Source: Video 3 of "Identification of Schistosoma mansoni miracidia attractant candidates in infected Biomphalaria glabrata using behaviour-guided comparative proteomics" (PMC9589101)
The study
Miracidia are the free-swimming larvae that infect the freshwater snail Biomphalaria glabrata. The authors collect snail-conditioned water (SCW) from uninfected snails and from snails at several times after exposure to miracidia, film how miracidia behave when it is added, and compare the proteins in the waters.

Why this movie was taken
It is the representative bioassay for SCW from snails 16 h after miracidia exposure. Miracidia hatched from eggs in infected mouse livers (about 30 per 100 µl) are in a 100 µl drop on a glass slide, filmed with an Olympus CKX41 microscope and camera, without any described label. One minute of baseline is recorded, 2 µl of SCW is added, then one more minute is recorded; the caption gives playback at 2x. Recording was at 15 frames per second. Single panel, no printed clock; how much of the two minutes this file keeps is unsure. Scale bar 1 mm. The paper says liver particles can remain in the water. The blurred red-pink mark at right, in both the first and last frames, is not explained.

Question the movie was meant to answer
Do the number of miracidia in view, their speed, turning or time in view differ before and after this water is added?

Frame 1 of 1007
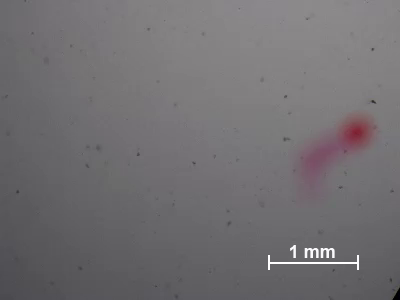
The system is a drop of water holding about 30 Schistosoma mansoni miracidia, larvae with only hours to find a snail. From other work, each is roughly 0.15 mm long, does not feed, and burns stored glycogen to beat the cilia on its epidermal plates, swimming at around 2 mm per second. Sensory endings, many of them near the front tip, sample the water, and the nervous system adjusts ciliary beating and body-wall muscle contraction. Near snail chemicals, including secreted glycoproteins and peptides, S. mansoni miracidia typically turn more often and double back when the signal weakens, which keeps them close to the source. The experiment probes whether water from snails exposed 16 h earlier, whose secretions may have changed with infection, still triggers that response.

The opening frame is presumably baseline, before the water is added. I cannot identify a miracidium with confidence: most of the scattered dark specks are well under larval length and are probably liver particles, though only movement will separate debris from larvae, and a pale swimmer could be lost at this contrast. The field, about 4.5 by 3.4 mm, probably covers only part of the drop, so larvae may be swimming outside it. Speed and turning cannot be judged from one frame.

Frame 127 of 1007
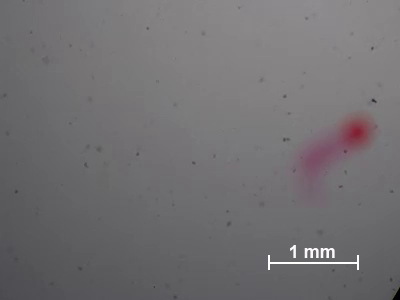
The miracidia are cruising through this part of the drop on nearly straight paths and leaving again, probably still in the baseline minute. One larva runs down the right side at frames 13 to 21 and another crosses the lower right at 85 to 93. Two more cross the left half together at 101 to 111, one heading straight down and the other slanting up and away, about 0.7 mm apart as they pass. Each body is about 0.2 mm long. If the file keeps both minutes, so that a frame is about 0.13 s, all four swim at 2.0 to 2.4 mm per second, close to the 2.2 to 2.4 reported for freshly hatched larvae [PMC3040701]. That agreement supports the time scale and means the epidermal cilia are beating at full cruising effort.

Each larva is in view for only one to one and a half seconds. The two that pass each other show no change of course, so they are probably not reacting to one another. The small specks keep their arrangement, which supports their being debris. With no more than two of about 30 larvae visible at once, most are elsewhere in the drop, and nothing here suggests lingering.

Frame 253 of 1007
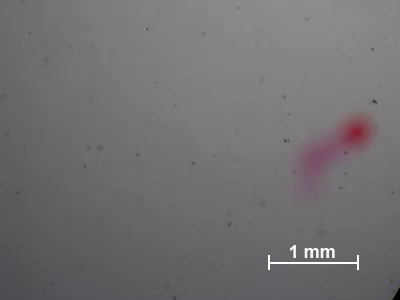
The miracidia are still only passing through, with no sign of gathering or lingering. One larva crosses the whole field between frames 143 and 163, entering at the right edge and leaving at the left about 2.7 s later, at 2.0 mm per second along a gently winding path. About 3 s after it leaves, a larva enters lower on the same left edge at 185 and swims up and out over the top by about 195 at 2.3 mm per second, almost without turning. This could be the first animal returning after a turn outside the view, or a second one. It is 0.2 to 0.25 mm long, and whichever it is, neither path doubles back inside the field.

The debris barely shifts, so nothing suggests the drop has been disturbed by adding snail water, and this is probably still baseline. Two visits against four just before is too few to call a change. With no local cue to make them turn, the larvae probably keep cruising elsewhere in the drop, since cilia that beat evenly carry an animal across this field in two seconds or so.

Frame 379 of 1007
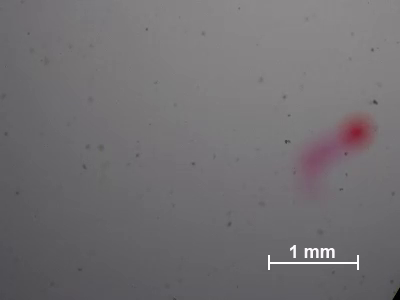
The miracidia make three quick crossings in this interval and then leave the field empty. At frames 289 to 295 one larva enters low on the right and slips out over the right-hand edge. At 323 to 331 another climbs the same side from bottom to top. At 357 to 375 a third enters at the lower left corner and crosses the entire field diagonally, passing through the middle and leaving at the upper right. They swim at 1.9 to 2.3 mm per second, and the paths are almost perfectly straight. The diagonal swimmer covers about 4.6 mm with hardly any net change of heading.

Such straight runs are what larvae without a host cue are expected to make, because they search new water rather than re-covering the same patch. The three could be one animal returning each time, since the gaps between visits are several seconds, or different animals. Visits are no rarer than at the start, so there is no trend in the baseline. Most of the population is probably swimming elsewhere, perhaps along the rim or surface of the drop. The debris keeps its arrangement, so there is still no sign that snail water has been added.

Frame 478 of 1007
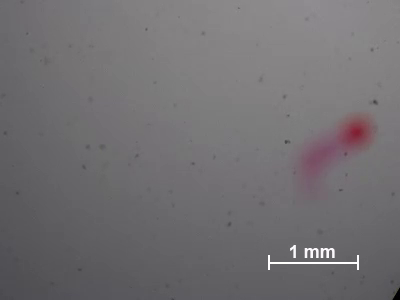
The miracidia are still crossing this area without staying. The one visit here is a slender larva about 0.2 mm long that enters over the top edge on the left at frame 421, swims down almost parallel to the left edge, and leaves at the bottom about 435. It covers about 2.8 mm in a straight line at roughly 1.75 mm per second, so its absence from the views before and after reflects steady ciliary cruising through the field rather than a change of depth or a stop.

One visit rather than two or three is no real drop at these numbers. The baseline so far is ten visits, each lasting between about one and three seconds, with typical speeds near 2 mm per second and little turning. The debris stays in place with only slight drift, so I see no sign of snail water being added. If the file keeps both full minutes, addition should fall near the middle, soon after this frame. A response to snail cues should show as slower, more curved paths and longer visits against this baseline.

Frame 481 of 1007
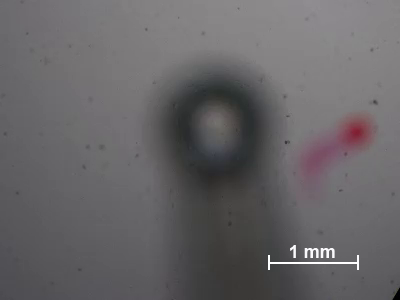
The baseline is ending: a blurred, round-ended shaft, almost certainly the pipette tip carrying the snail water, enters at frame 479 and stands over mid-field by 480. It is out of focus, so it is probably above the imaged layer. The visible debris keeps its arrangement, so no flow shows yet and I can't tell whether the 2 µl has been released. No miracidium is visible, though one beneath the dark tip could be missed.

Once mixed, the snail water would be diluted about fifty-fold. Snail proteins would take an hour or more to diffuse a millimetre, so in the coming minute the injection flow must do most of the spreading, probably leaving a patchy cue strongest near the tip. Larvae would sense it only on swimming into it. Early changes could therefore reflect flow carrying larvae, and only repeated turning or longer stays after the debris settles would point to a chemical response.

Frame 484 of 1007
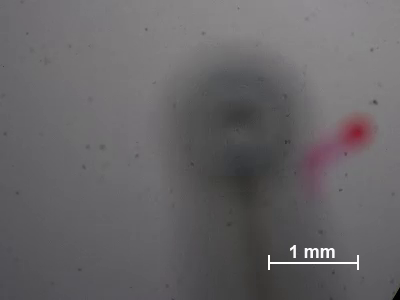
The snail water is still being delivered or is about to be, and no larval response can be read yet. The pipette tip has shifted and become more diffuse, losing its bright centre, so it is probably changing height or angle over the drop. Neither that nor the tip's shadow shows whether the 2 µl has left it. No miracidium is recognisable, although the shadow still covers mid-field. The specks reappearing within it are much smaller than a larva and probably debris.

Only a fraction of a second has passed, so a larva cruising at the published speed would have swum well under 1 mm. Most larvae therefore could not yet have met the snail proteins, let alone shown repeated turning.

The debris holds its arrangement, but I leaned too heavily on that earlier: particles settled on the glass could stay put while the water above them moves, so their stillness does not exclude release or flow.

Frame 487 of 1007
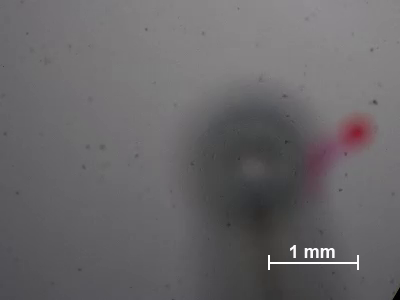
The miracidia give no readable response yet, as the snail water is still being delivered or is about to be. The pipette tip has moved about half a millimetre across the drop, its bright centre has returned and its shadow has tightened, so it has probably changed height or angle again, perhaps coming closer to the imaged layer. None of this shows whether the 2 µl has been released.

No miracidium is recognisable, either in the strip the shadow has uncovered or through the shadow itself, where small debris still shows. That fits the sparse baseline visits and cannot be read as avoidance of the tip. The same specks keep their places, so any flow has not shifted them, though they may be settled on the glass. At most about 0.4 s has passed, enough for a larva to cruise under 1 mm, but too little to show a change in turning or time in view.

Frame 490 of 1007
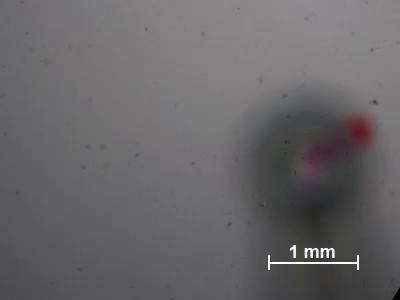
The miracidia still give no readable response, and the snail water's release remains unconfirmed. The pipette tip sweeps about 0.6 mm across the drop in one frame, then almost stops, so the person adding the water is probably still positioning or spreading it. If the tip touches the liquid, such a sweep would stir it and help carry snail proteins beyond the point of delivery, but neither contact nor flow is shown.

No larva is recognisable in the area just uncovered. A small ring-like particle appears where the darkest part of the tip had been and then stays put. It is well under larval length, so it is probably debris that was hidden, though arrival with the added water can't be excluded. Neighbouring specks keep their places, so there is still no visible flow near the imaged layer. An empty field this briefly matches baseline and does not indicate avoidance.

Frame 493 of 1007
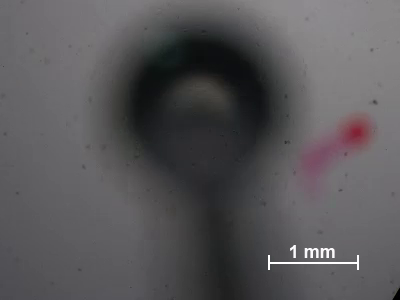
The miracidia still give no readable response, as the snail water is still being delivered or is about to be. The pipette tip sweeps about 0.9 mm back across the drop, then another half millimetre or so, and stays almost still in the last two frames. Its dark outline is now stronger and about 1.5 mm across, with the bright centre reduced to a crescent. A 2 µl droplet would be about 1.5 mm wide, so snail water could be hanging at the tip, but a change in the tip's height or tilt, or a meniscus, would look much the same at this blur.

No larva is recognisable in the area just uncovered, but one under the darkest part could be hidden. The ring-like particle and neighbouring specks hold their places, so the sweep has not visibly stirred the imaged layer. If release is only now happening, most larvae have yet to meet any snail proteins, and their response window has barely opened.

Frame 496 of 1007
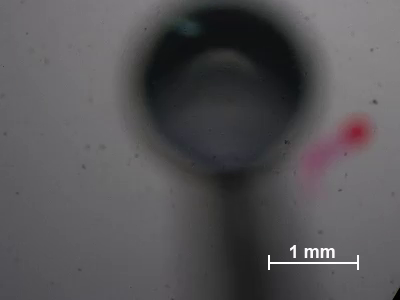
The snail water now appears to be hanging from the pipette tip as a droplet, so most or all of it has probably not yet reached the larvae. Over three frames the blurred shape at the tip becomes a closed, rounded outline, distinct from the shaft, and widens from about 1.5 to 1.8 mm. That is close to the 1.6 mm of a 2 µl sphere, allowing for blur. The droplet may be growing as liquid is expelled, but the sharper edge suggests it is also nearing the imaged layer, which could alter its apparent width. A meniscus touching the drop remains possible.

If it is still hanging in air, the earlier sweeps would not have stirred the drop, making my suggestion of spreading less likely. The specks, including the cluster now at the droplet's edge, keep their places, and no miracidium is recognisable. The larvae therefore give no readable response, and this still belongs with baseline rather than treatment.

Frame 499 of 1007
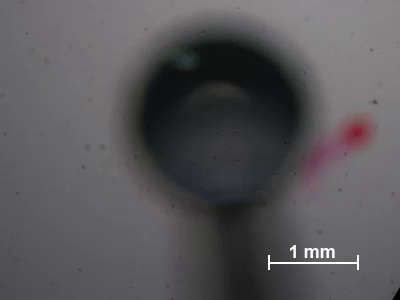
The snail water probably still hangs from the pipette tip, so the miracidia remain effectively at baseline. The droplet, its internal highlight and the shaft shift together by about 0.35 mm over three frames. The rounded outline stays about 1.7 to 1.8 mm wide, without spreading or collapsing. A liquid bridge to the drop below would more likely stretch or distort under such a movement, so this weakens the meniscus alternative without excluding it. The earlier widening has stopped, which suggests that expulsion of the 2 µl has finished or paused.

The debris seen through the droplet, including the cluster near its edge, keeps its places. No flow is therefore visible in the imaged layer, though settled particles are a poor test of movement higher up. No miracidium is recognisable in the uncovered area or through the paler interior, but the darkest crescent could hide one. Only contact and merging would start the chemical exposure, and neither is evident yet.

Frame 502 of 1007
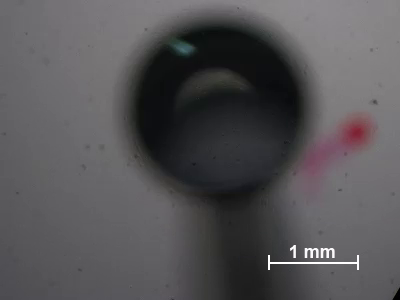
The snail water probably still hangs as a droplet on the pipette tip, now closer to the larvae's drop, so the miracidia have yet to receive the cue. The droplet shifts by a little over 0.1 mm, mostly in a single frame. Its rim, highlight and internal crescent sharpen together, which favours lowering toward the imaged layer over expulsion alone. It also widens slightly, to nearly 1.9 mm, so my earlier statement that widening had stopped was premature. That is broader than a 2 µl sphere, perhaps because it surrounds the tip or is beginning to flatten on contact, but the closed outline shows no merging.

Debris inside and beside the droplet keeps its places. Some specks darken and others fade, probably because the droplet alters the light path, so this is not evidence of flow or new arrivals. No miracidium is recognisable, and the dark rim could hide one. The larvae's response still cannot be judged.

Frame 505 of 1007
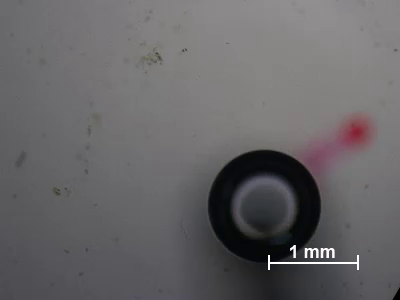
The snail water has probably now entered the larvae's drop, and the miracidia's response period is beginning. Between frames 502 and 503 the blurred droplet gives way to a sharp, dark-rimmed sphere about 1.25 mm wide, which stays put as the tip's shadow fades. It looks like an air bubble expelled with the water and left behind as the tip withdraws; the earlier outline may itself have been a bubble, so my hanging-droplet reading is less secure.

In the same step the debris is swept away from the delivery point. Most specks within about 2 mm of the bubble are gone, and particles now lie in an arc 2 to 2.5 mm from it, while specks on the far left are still there, pushed outward by only 0.03 to 0.05 mm. In the companion Milli-Q and uninfected-snail clips delivery clears the particles into a ring in the same way, so this is flow from the injection rather than a response to snail chemicals. The snail proteins were therefore probably carried out over roughly the same distance at once.

A larva about 0.2 mm long comes in at the left edge at 503 and has moved some 0.3 mm further in by 505, so it is probably a swimming miracidium, just beyond the swept arc.

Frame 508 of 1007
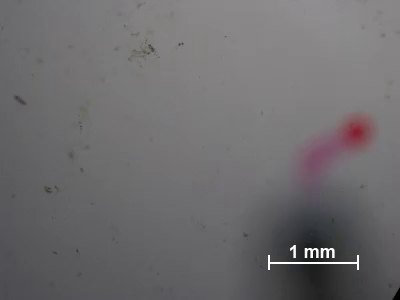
The larva near the left edge is a miracidium swimming steadily through the disturbance. From frame 505 to 507 it advances about 0.3 mm up its body axis, then gains about 0.35 mm more by 508, after allowing for nearby debris shift. Its axis now tilts the opposite way and its path bends left. If the file keeps both minutes, each frame is roughly 0.13 s, so its pace of a little over 1 mm per second fits ciliary swimming, somewhat slower than the baseline larvae.

The bubble vanishes in the same step, probably bursting at the surface. Debris above it moves up and debris beside it moves sideways, each about 0.1 mm directly away from where the bubble stood, so the collapse or the added volume gave the water another outward push. That push would carry the larva outward too, but by only about a quarter of its step, so much of the bend is probably its own steering. It still cannot be called a response to snail water, because the larva lies about 2.7 mm from the bubble, beyond the arc of swept debris. The tip's shadow remains overhead, so delivery may not be finished.

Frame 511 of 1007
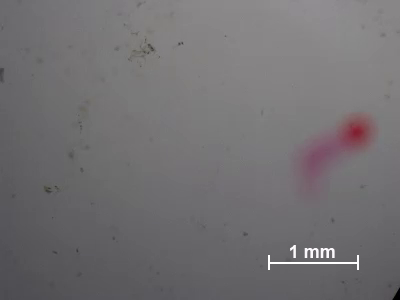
The first miracidium seen after delivery has reached the margin of this part of the drop, still swimming and with no turn back yet toward the area where snail water was probably released. From its place at 508 it has moved at least 0.35 mm up and outward, and the left edge now cuts through its body, which has swung nearly upright. Over roughly 0.4 s that is about 0.9 mm per second or more, compatible with continued ciliary swimming. The similar distance gained in the single step to 508 was therefore probably exaggerated by the outward push of water or uneven frame timing, and is not evidence of a sprint.

The pipette's shadow is gone, so delivery is probably finished. The debris no longer moves measurably, so the outward flow has stopped near the imaged layer and the cue will now spread mainly by diffusion, slow residual currents and the larvae's own stirring. The larva is more than 3 mm from the delivery point, outside the swept arc of debris, and may not have met any snail proteins. Reaching the edge is thus neither avoidance nor a failed response.

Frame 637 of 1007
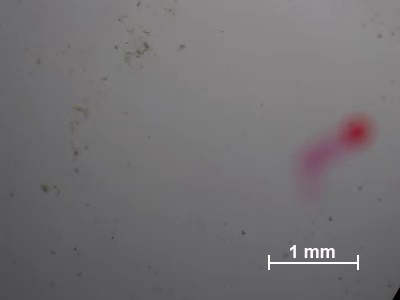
The miracidia come into this part of the drop in quick succession in the ten seconds after delivery. The larva at the left edge apparently turns back, re-entering by 513, then loops through the swept debris and leaves on the same side by about 523. From 519 two others enter at the bottom and one at the right, so three are in view at 523 and again at 527 to 531. Most keep going: one crosses to the right edge, one leaves over the top near 539, and one runs from right edge to left by 549. A larva re-enters on the right at 537, about where one left some 0.8 s earlier, then curves out over the top, so it may have turned back just out of view. Shorter visits follow until 585, and the rest of the interval is empty.

The two larvae about 1 mm apart near 531 have nearly parallel bodies but are swimming in opposite directions, so no shared current or light is steering them. Typical speed is about 1.8 mm per second, slightly below baseline. More arrivals plus one clear loop would fit a weak attraction to the cue, but the delivery flow could also have redistributed larvae, and the lull after 585 shows they have not gathered.

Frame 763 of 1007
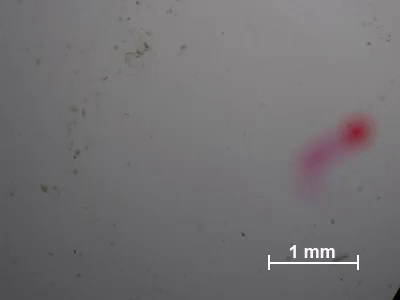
A miracidium is now turning back repeatedly around the place where snail water was delivered, the kind of path expected near a host cue. It enters over the top at frame 715, swims down past the delivery point, bends back near the bottom edge at 733 to 739, runs up and to the right, and curves down again by 761. From 723 to 763 it never strays more than about 1.25 mm from that point. Its speed is about 1.3 mm per second, against about 2 in baseline, and it has stayed in view more than 6 s, where no baseline visit lasted 3. In other work S. mansoni larvae slow and turn more near active snail peptides [PMC6358113], which keeps them near the source. The smoothly curved path with the cilia still driving it forward suggests steering by the body wall or uneven beating rather than stopping.

Other larvae only pass. Two enter at the lower left at about 673 and 677, converge to about 0.2 mm at 695 and leave together at the upper right, the slower one on a winding path. Another clips the lower left corner at 743 to 749. One looping animal is not a gathering, and it could be an individual quirk, so the response is suggestive rather than shown for the population.

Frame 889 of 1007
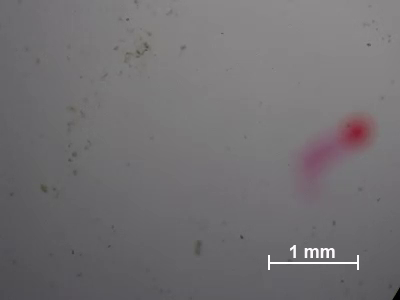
The looping miracidium finally leaves the delivery area. It bends back once more at the bottom, then swims up and away to the upper left, going out of view just after frame 791. Its whole visit lasts about 10 s, and it has swum nearly 13 mm to end only about 3.4 mm from where it came in. The smoother, straighter exit would fit losing the cue, though no concentration is visible here.

The field is then empty until about 837. After that one larva cuts the lower left corner, and another enters over the top at 839 and swims down to leave at the bottom by 857 at 1.6 mm per second. A third stays in the lower left from about 849 to 863, turning through steep angles, and briefly shows as a round spot at 859, so it is swimming along the line of sight and its apparent slowness is partly depth motion. Three larvae are in view at 855. At 879 to 881 one appears again in that corner, and at 887 a paler animal comes in from below.

The paths remain slower and more curved than in baseline, and visits often overlap, but larvae still leave. Most debris stays near its place, so their movement is mainly self-propelled.

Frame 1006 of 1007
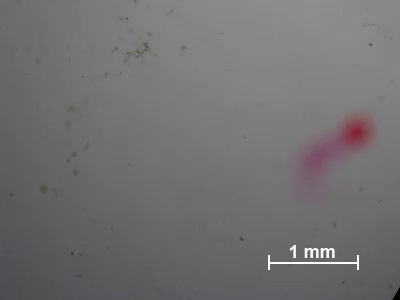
The miracidia end the recording still visiting this part of the drop without gathering. The larva that came in from below at 887 swims obliquely across to the right at about 1.3 mm per second, turns upward near the right edge and leaves over the top by about 917. Some 1.5 s later one enters at the right and runs down that side until 939, perhaps the same animal after a turn out of view. A larva appears at the upper left edge at 969, and at 979 to 995 one crosses from there to the lower right at 1.9 mm per second, close to baseline. Frame 1006 is empty.

Since delivery at least one larva is in view in about half the frames, against about a quarter in baseline, and up to three at once rather than two. Typical speed falls from about 2.0 to 1.5 mm per second, and turning per quarter second rises from about 7 to 19 degrees. That is the direction expected of larvae sensing a host, so the cilia and body wall are probably responding to something delivered. The effect is modest and seems to be fading, since larvae are rarer now than just after delivery. Because the same few animals may return, and a single clip has no replicates, I hold it as probable rather than proven.

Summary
Schistosoma mansoni miracidia swim by beating cilia on their epidermal plates. In other work, snail chemicals make them swim more slowly and turn more, which keeps them near a host [PMC6358113]. Times here assume the file keeps both minutes, about 0.13 s per frame.

During baseline (frames 1-478) larvae roughly 0.2 mm long made ten short visits, at most two at once, on mostly straight paths at about 2 mm per second. The pipette entered at frame 479. Snail water probably joined the drop at 502-503, when a bubble appeared and debris near it was swept into an arc 2 to 2.5 mm away. The bubble was gone by 508 and the tip's shadow by 511.

Larvae then arrived more often, with three in view at 523 and 527-531. From 715 to 791 one larva stayed about 10 s, for much of it looping within about 1.25 mm of the delivery point. Three were in view again at 855. Larvae still left, no gathering formed, and frame 1006 was empty.

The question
Within this clip all four measures shift after the water is added, some more convincingly than others. At least one larva is in view in about 24% of frames before and 51% after, and the mean number rises from about 0.26 to 0.64. Median speed falls from about 2.0 to 1.5 mm per second, and median turning per quarter second rises from about 7 to 19 degrees. Median visit length rises only from 1.3 to 1.9 s, within chance, but the longest goes from 2.7 to 10 s. The slowing and turning fit a response to snail cues. Repeat visits by a few animals, depth motion and the injection itself are possible contributors.

The companion clips help. With Milli-Q water the mean number in view hardly changes (about 0.6 before and after) and larvae do not slow. With water from uninfected snails, larvae crowd the field, roughly ten or more at once. Water from 16 h snails therefore looks active but much weaker than uninfected-snail water. That is one clip of each, so it illustrates rather than proves an effect of infection.

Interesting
1. Larvae slow and loop but do not accumulate. Snail secretions may lose an attractant or gain a deterrent after infection, or this sample may simply have been dilute. My confidence in the slowing is moderate, in the cause low. A dilution series of uninfected and 16 h water, tested blind in replicate, would separate these.

2. The larva at 715-791 turned back several times around the delivery point. Repeated turn-backs would fit sensing a falling concentration, but an idiosyncratic or injured animal could circle too. Adding a visible dye to the snail water would show whether each turn falls at the edge of the plume.

3. Injection pushed particles about 2 mm outward in one step, also with Milli-Q water. The cue is therefore spread by flow at once, and larvae may be moved as well. Delivering the water slowly, with tracer beads, would tell mechanical displacement from chemical response.

